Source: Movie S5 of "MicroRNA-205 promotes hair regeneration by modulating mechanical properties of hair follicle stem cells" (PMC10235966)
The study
The authors image hair follicles in the skin of living, anaesthetised mice by multiphoton microscopy, measure stiffness and the actomyosin cytoskeleton in the stem cell region, and test what raising the microRNA miR-205 does there. The region has two compartments: the bulge, which holds the hair follicle stem cells (HF-SCs), and the hair germ (HG), progenitor cells at its lower end.

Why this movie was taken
It shows one follicle from a mouse in which miR-205 was induced in skin epithelium with doxycycline (Krt14-rtTA with pTRE2-miR-205); days of induction are not stated for this movie. Epithelial nuclei carry H2b-GFP (Krt14-H2b-GFP), shown in grey. Single panel, 3D rendering in a box. A constant red dotted line outlines the HF-SC and HG compartments; a yellow dotted line and green arrowheads track the bottom of the HG. The printed clock (h:min:s) runs from 0:00 to 3:54; the paper's time-lapse interval is 6 min. Scale bar 20 µm.

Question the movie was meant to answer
Do the size and shape of the hair germ and of the stem cell compartment above it change over about 4 h after miR-205 induction, and if so how?

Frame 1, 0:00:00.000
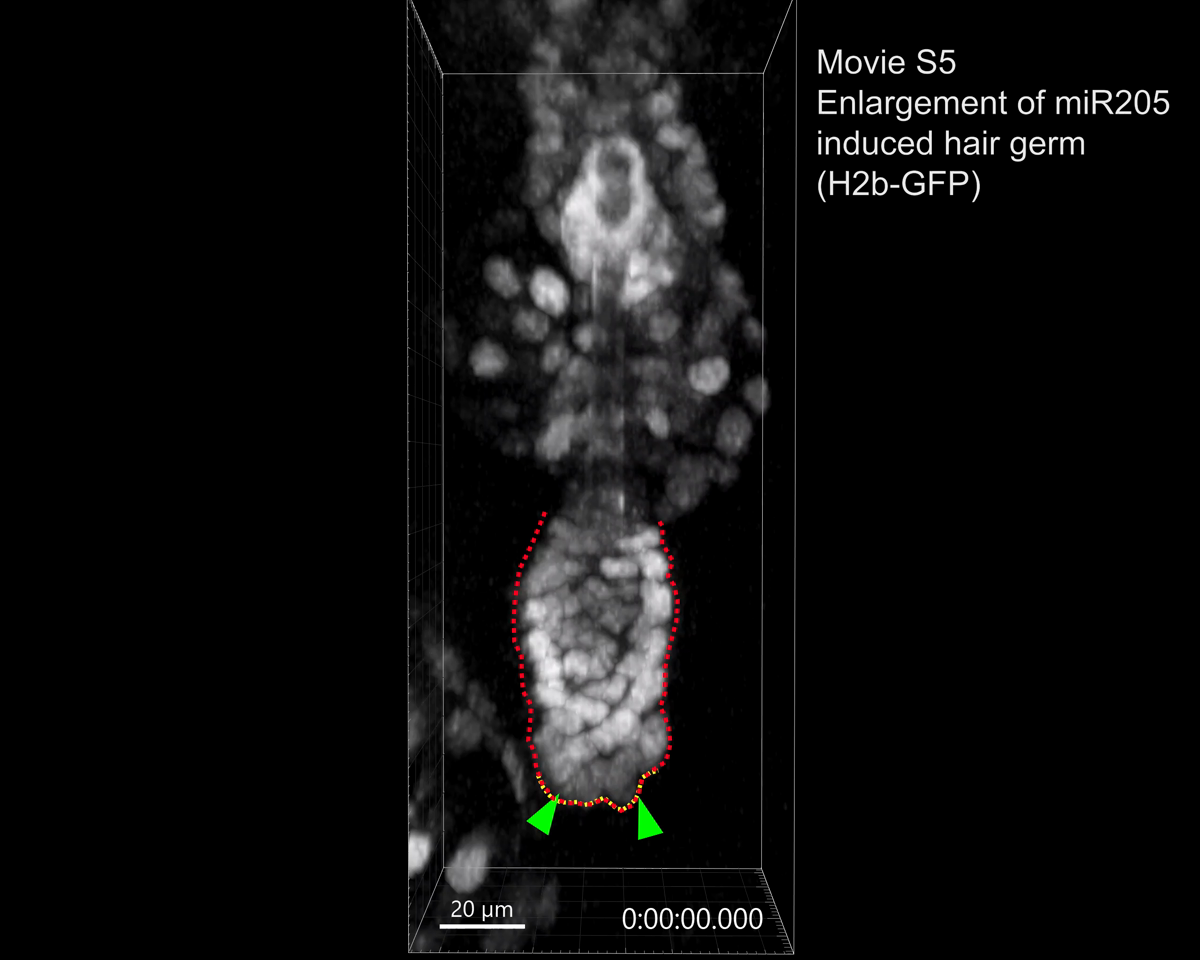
This is the lower end of a hair follicle that looks to be at rest or just leaving rest: short, with no bulb grown down into the dermis. Krt14-H2b-GFP marks epithelial nuclei, so the dermal papilla, the mesenchymal cluster that normally sits against the hair germ and signals to it, is unlabelled and would lie in the dark space below. Higher up, the large, widely spaced nuclei flanking the hair canal are probably sebaceous gland cells.

Below them the bulge stem cells form a sleeve of closely packed nuclei, many elongated, around a dimmer core. The hair germ caps its base. In other work, germ progenitors respond first when a new hair cycle starts, dividing and pushing downward, while bulge cells stay quiescent longer. Stiff, contractile actomyosin could restrain that change of shape; the experiment asks whether raising miR-205 releases it.

At this baseline the two compartments together span roughly 70 µm by 35–40 µm, and the germ is a short, blunt cap with a slightly uneven lower edge. The tracking line coincides with the fixed outline here, so later separation will report movement of the germ's base. Doxycycline induction preceded filming, so this is not an untreated state, and one frame cannot show whether growth is already under way.

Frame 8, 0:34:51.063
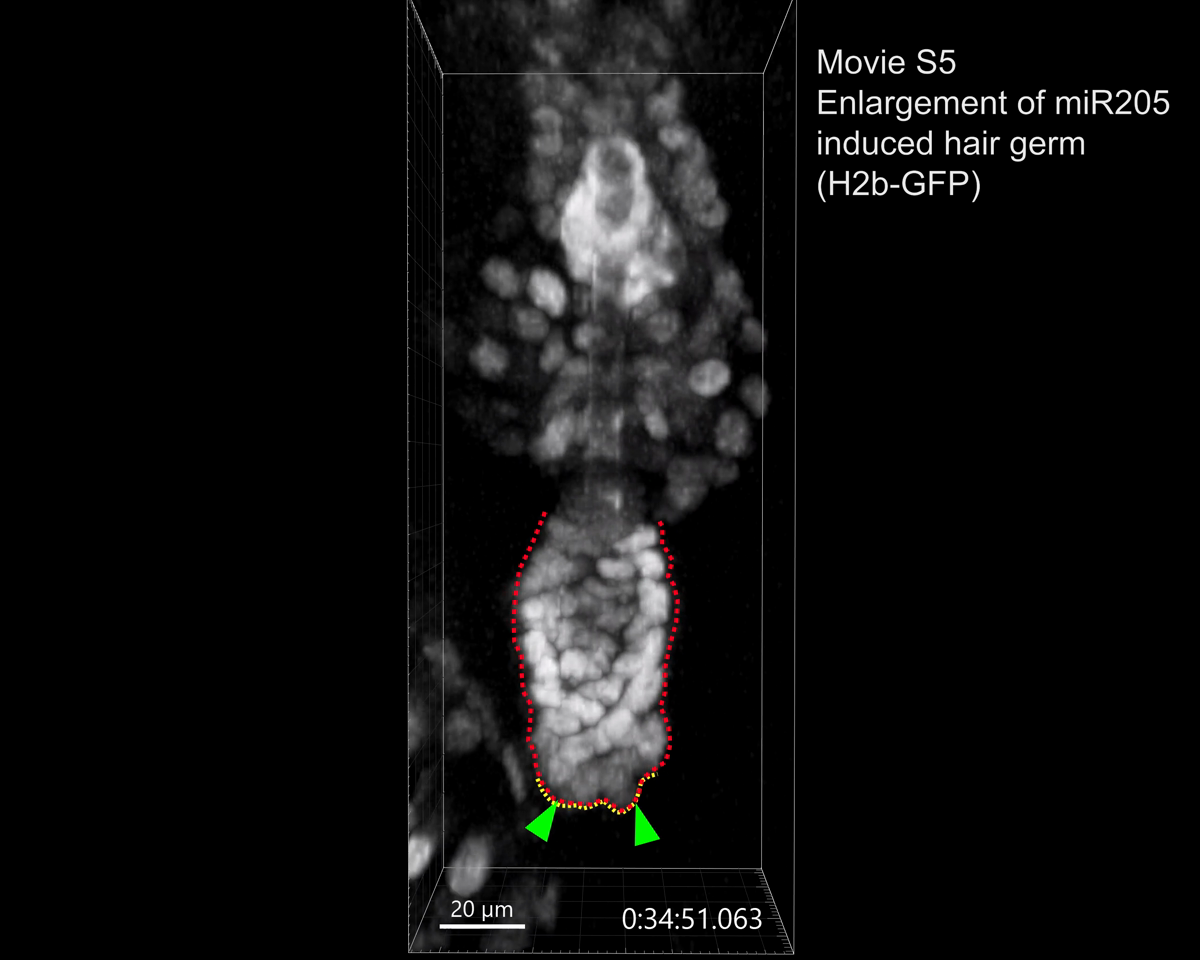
The hair germ has probably already begun a slow creep away from the bulge. The edge of its nuclear signal, which can be read independently of the tracked line, lies about 0.65 µm lower than at the start. That is small, but the edge has moved steadily in one direction and its scatter between time points is only about 0.15 µm. The bulge stem cells keep their places along the follicle axis: the same elongated nuclei have the same neighbours, and neither the upper nor the lower sleeve has moved downward. The whole lower follicle has shifted sideways by about 0.7 µm, probably slight tissue drift.

So the follicle is changing slowly rather than in a sudden step. If miR-205 has softened its cells, as the study's premise suggests, remodelling could accumulate through cell shape change, rearrangement or growth over hours. I see no condensed or splitting chromatin that would mark a division in either compartment, although packed nuclei in the dim germ could hide one. Nuclei below and beside the germ, outside the follicle, have moved about 0.5 µm the same way, so part of the creep may be drift of the deep tissue.

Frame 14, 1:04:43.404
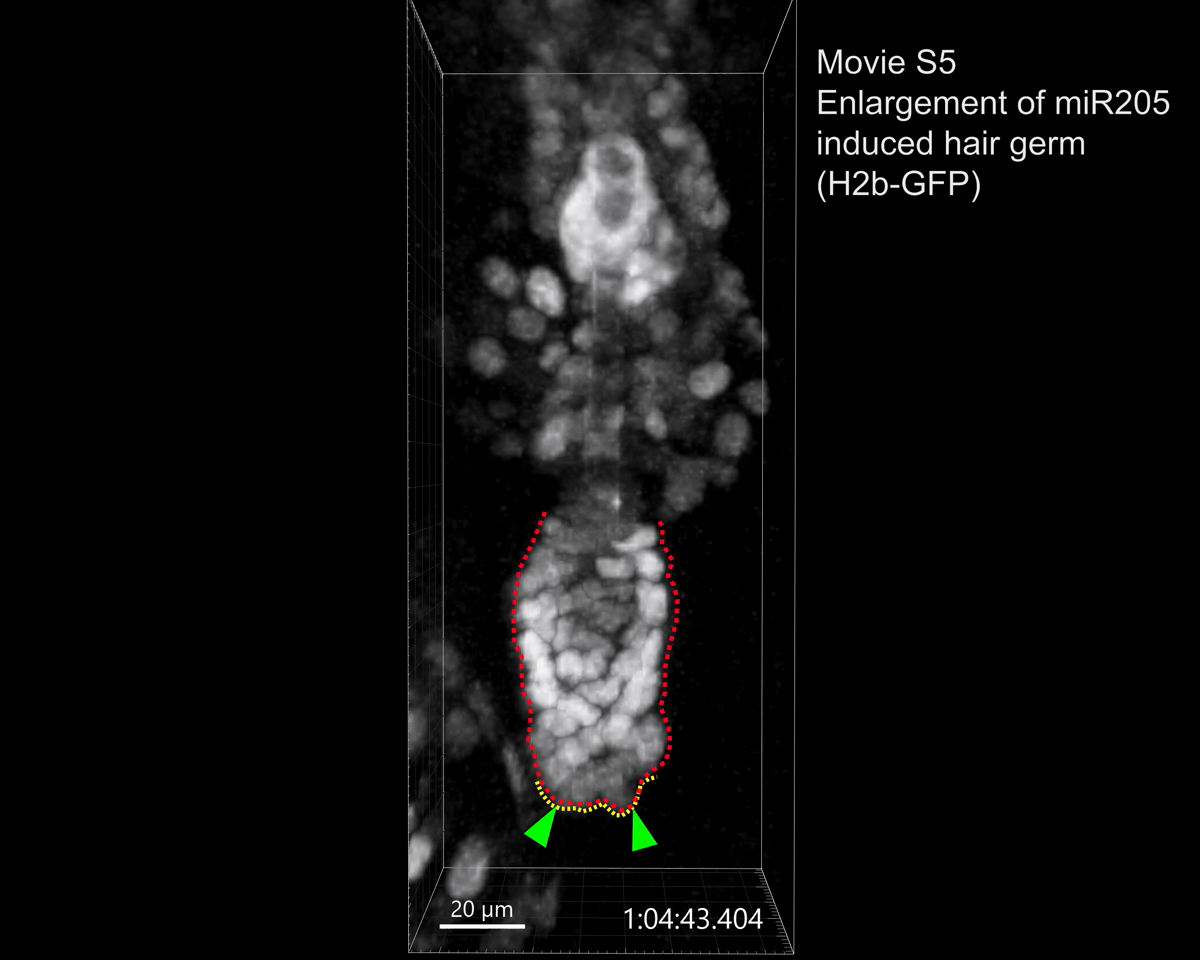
The hair germ goes on extending at the same slow pace: its lower edge is now about 1.3 µm below its starting position, twice the displacement of half an hour ago. The lower bulge has started to move too. Nuclei near the bulge–germ border have shifted about 0.4–0.5 µm toward the germ, while the upper bulge has not moved along the axis. The follicle is therefore not sliding downward as a whole; it is being stretched, with displacement growing toward its base. The bulge stem cells keep their recognisable neighbours and the sleeve has widened by no more than about 0.5 µm.

A few nuclei at the bulge–germ border have changed outline slightly, which could be small cell rearrangements or just rotation in the projection; the lower follicle has also shifted sideways by about 1.2 µm. I see no division figure. Cell shape change or slippage would fit this graded stretch, and softened cells might allow it. Nuclei outside the follicle, below and beside the germ, have moved 1–1.5 µm in the same direction, so deformation of the surrounding deep tissue remains possible. This movie does not measure stiffness.

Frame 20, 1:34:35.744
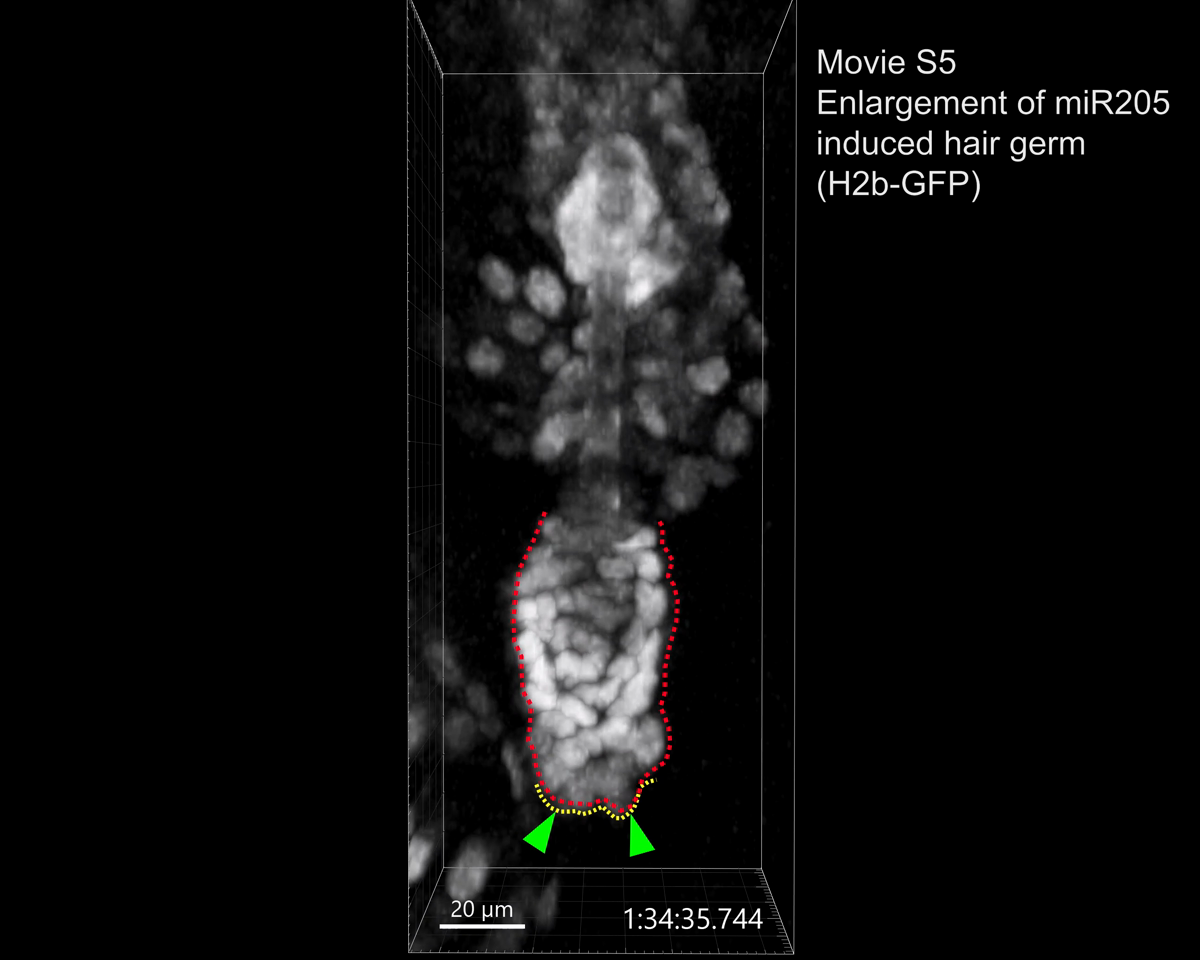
The lower follicle keeps extending without a sudden step. The base of the hair germ has gained about another 0.7 µm and is now about 2 µm below its starting position. Some of this comes from the bulge above: stem cell nuclei at the lower end of the sleeve have moved about 0.8 µm toward the germ, while those in its upper half have stayed put. The same nuclei keep the same neighbours, so both compartments are lengthening by small amounts. The presumed sebaceous nuclei and a flattened nucleus beside the germ have barely moved, which argues against simple sliding. Brighter nuclei outside the follicle below the germ have moved 1.5–2 µm the same way, however, so deep tissue movement may contribute.

Within the germ, a narrow dark cleft lies between the bright nuclei at the bulge border and the dimmer cap below. A shallow cleft was already there at the start and it has become a little sharper, so it is more likely a boundary between two groups of cells than a new gap. I see no division figure. Cell shape change and slippage, as softened, less contractile cells might allow, remain plausible, and slow cell growth cannot be excluded.

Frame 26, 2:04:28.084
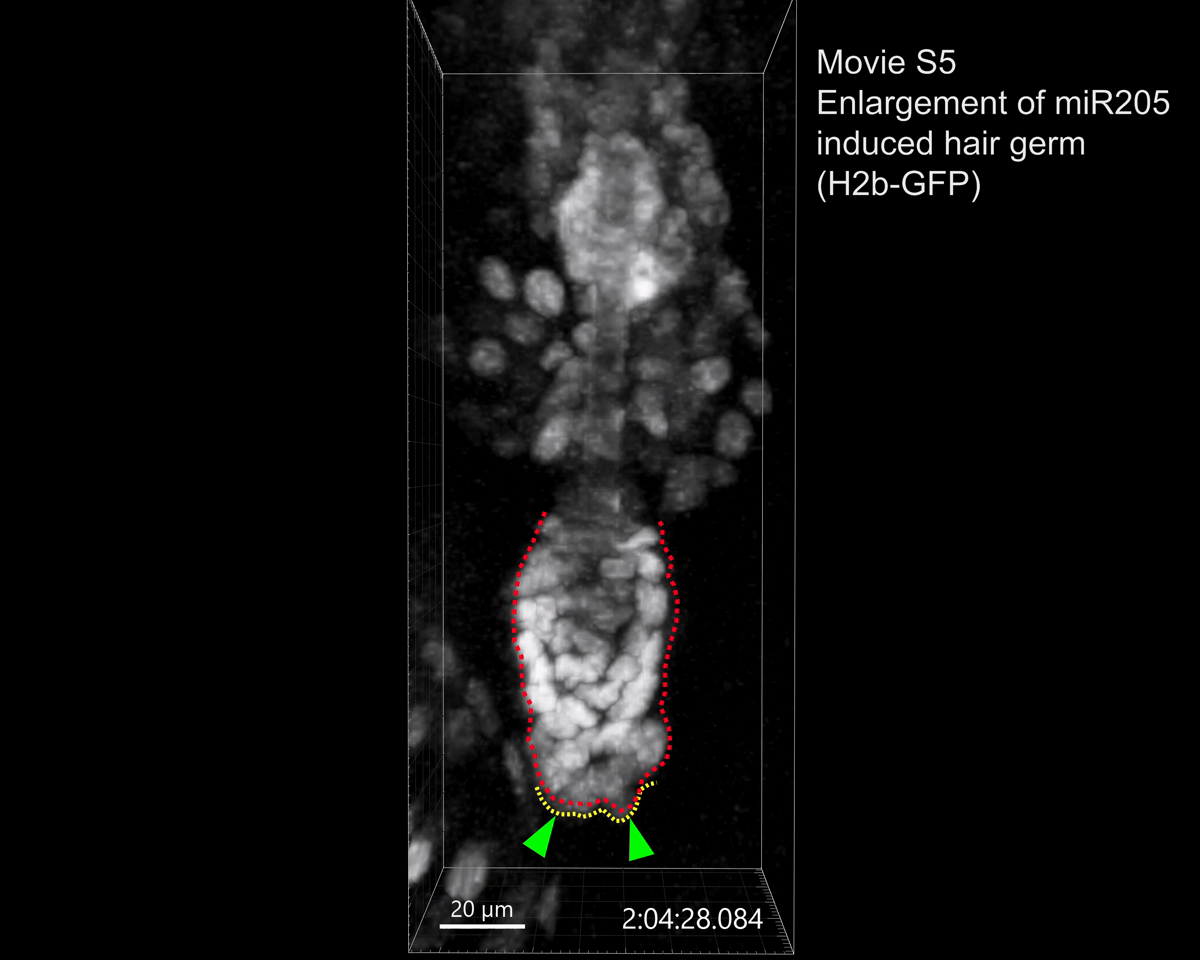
The lower follicle is still extending, with no sign of slowing. The base of the germ gained roughly 0.7–0.9 µm in this half hour, as in the intervals before, and lies about 2.8 µm below its starting position. Bulge stem cells at the bottom of the sleeve have now moved about 1.2 µm toward the germ, while the upper bulge has not moved along the axis. Nearly half of the displacement at the base is therefore stretch within the lower bulge, and about 1.5 µm is lengthening of the germ itself. The stem cells keep their neighbours, so the sleeve is deforming without visible cell exchange, and its middle has widened by about 1 µm at most.

The dark cleft in the upper germ stands out a little more than half an hour ago. It moves with the surrounding nuclei, so it is a structure in the germ; progenitors may be parting slightly along it, although sharper imaging could also deepen it. I see no division figure, so shape change, slippage or slow growth could each supply the extra length. Whether reduced actomyosin tension permits this cannot be read from nuclei alone.

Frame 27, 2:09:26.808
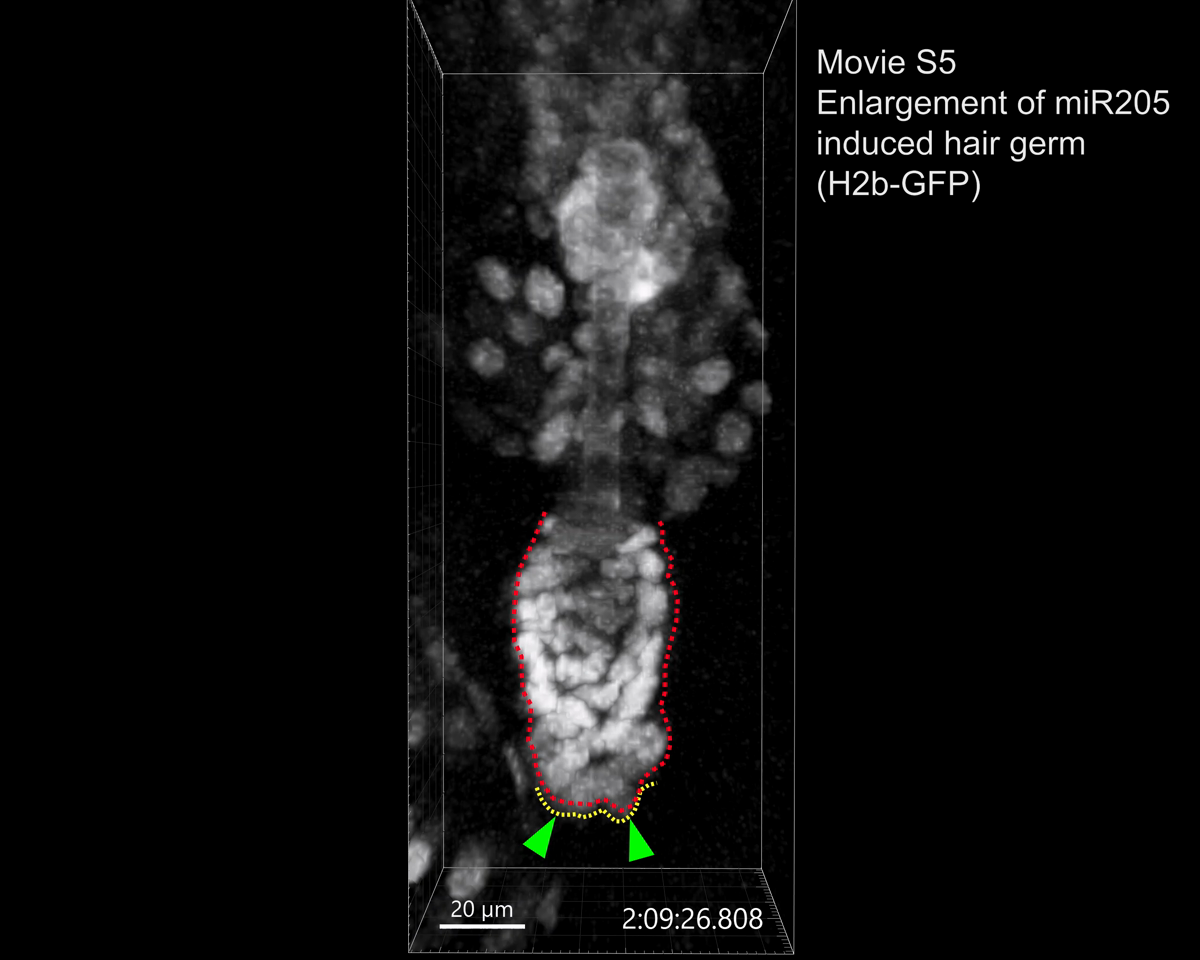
The hair germ did not measurably extend over these five minutes: its base stays about 2.8 µm below its starting position. At the rate so far, only about 0.1 µm would be expected, so this cannot tell slow extension from a stop. It does show that the displacement is holding rather than springing back. The bulge stem cells keep the same elongated nuclei and neighbours, and I see no division figure.

The dark cleft in the upper germ is unchanged in place and depth, which supports reading it as a real boundary between the border nuclei and the germ cap. The hair-canal column above the bulge looks more continuous while the presumed sebaceous nuclei beside it stay in place, fitting a slight shift in imaging conditions rather than cell movement.

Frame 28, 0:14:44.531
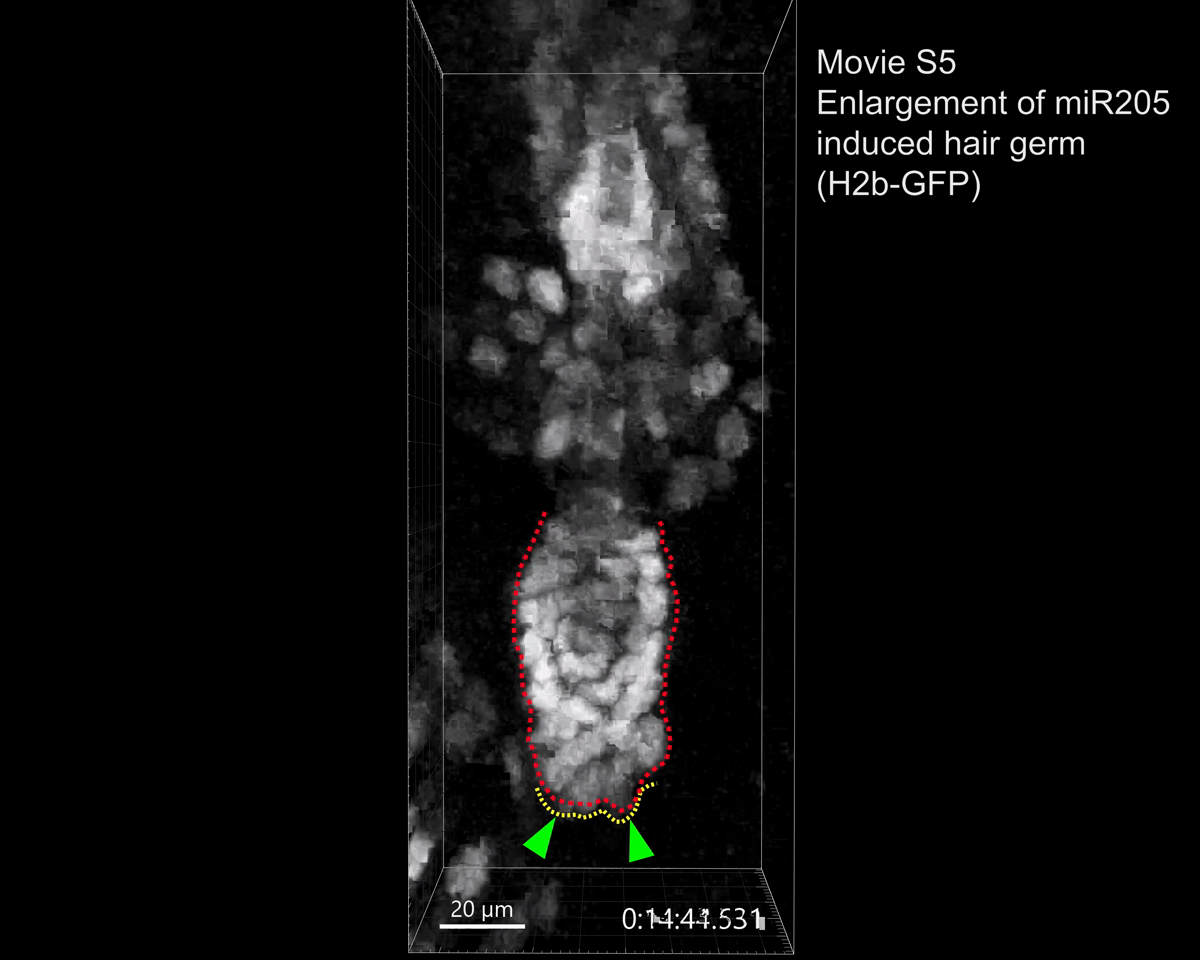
This frame gives no evidence of a new step by the hair germ. Its clock reads about 0:15, but its place in the sequence is about 2:14, and the tracked base sits about 2.9 µm beyond the starting outline, between the positions just before and after it. The broken, blocky nuclei and garbled clock digits point to a decoding fault that mixes an earlier image into this one, so I read neither recoil nor growth of the germ from it.

For the same reason, the rounder cluster in the bulge core, the lost hair-canal column and the reshaped bright cells above it should not be taken as stem cells or their neighbours rearranging. The last dependable state remains 2:09: a modestly extended germ beneath a bulge whose lower end has stretched with it, the mechanism unresolved.

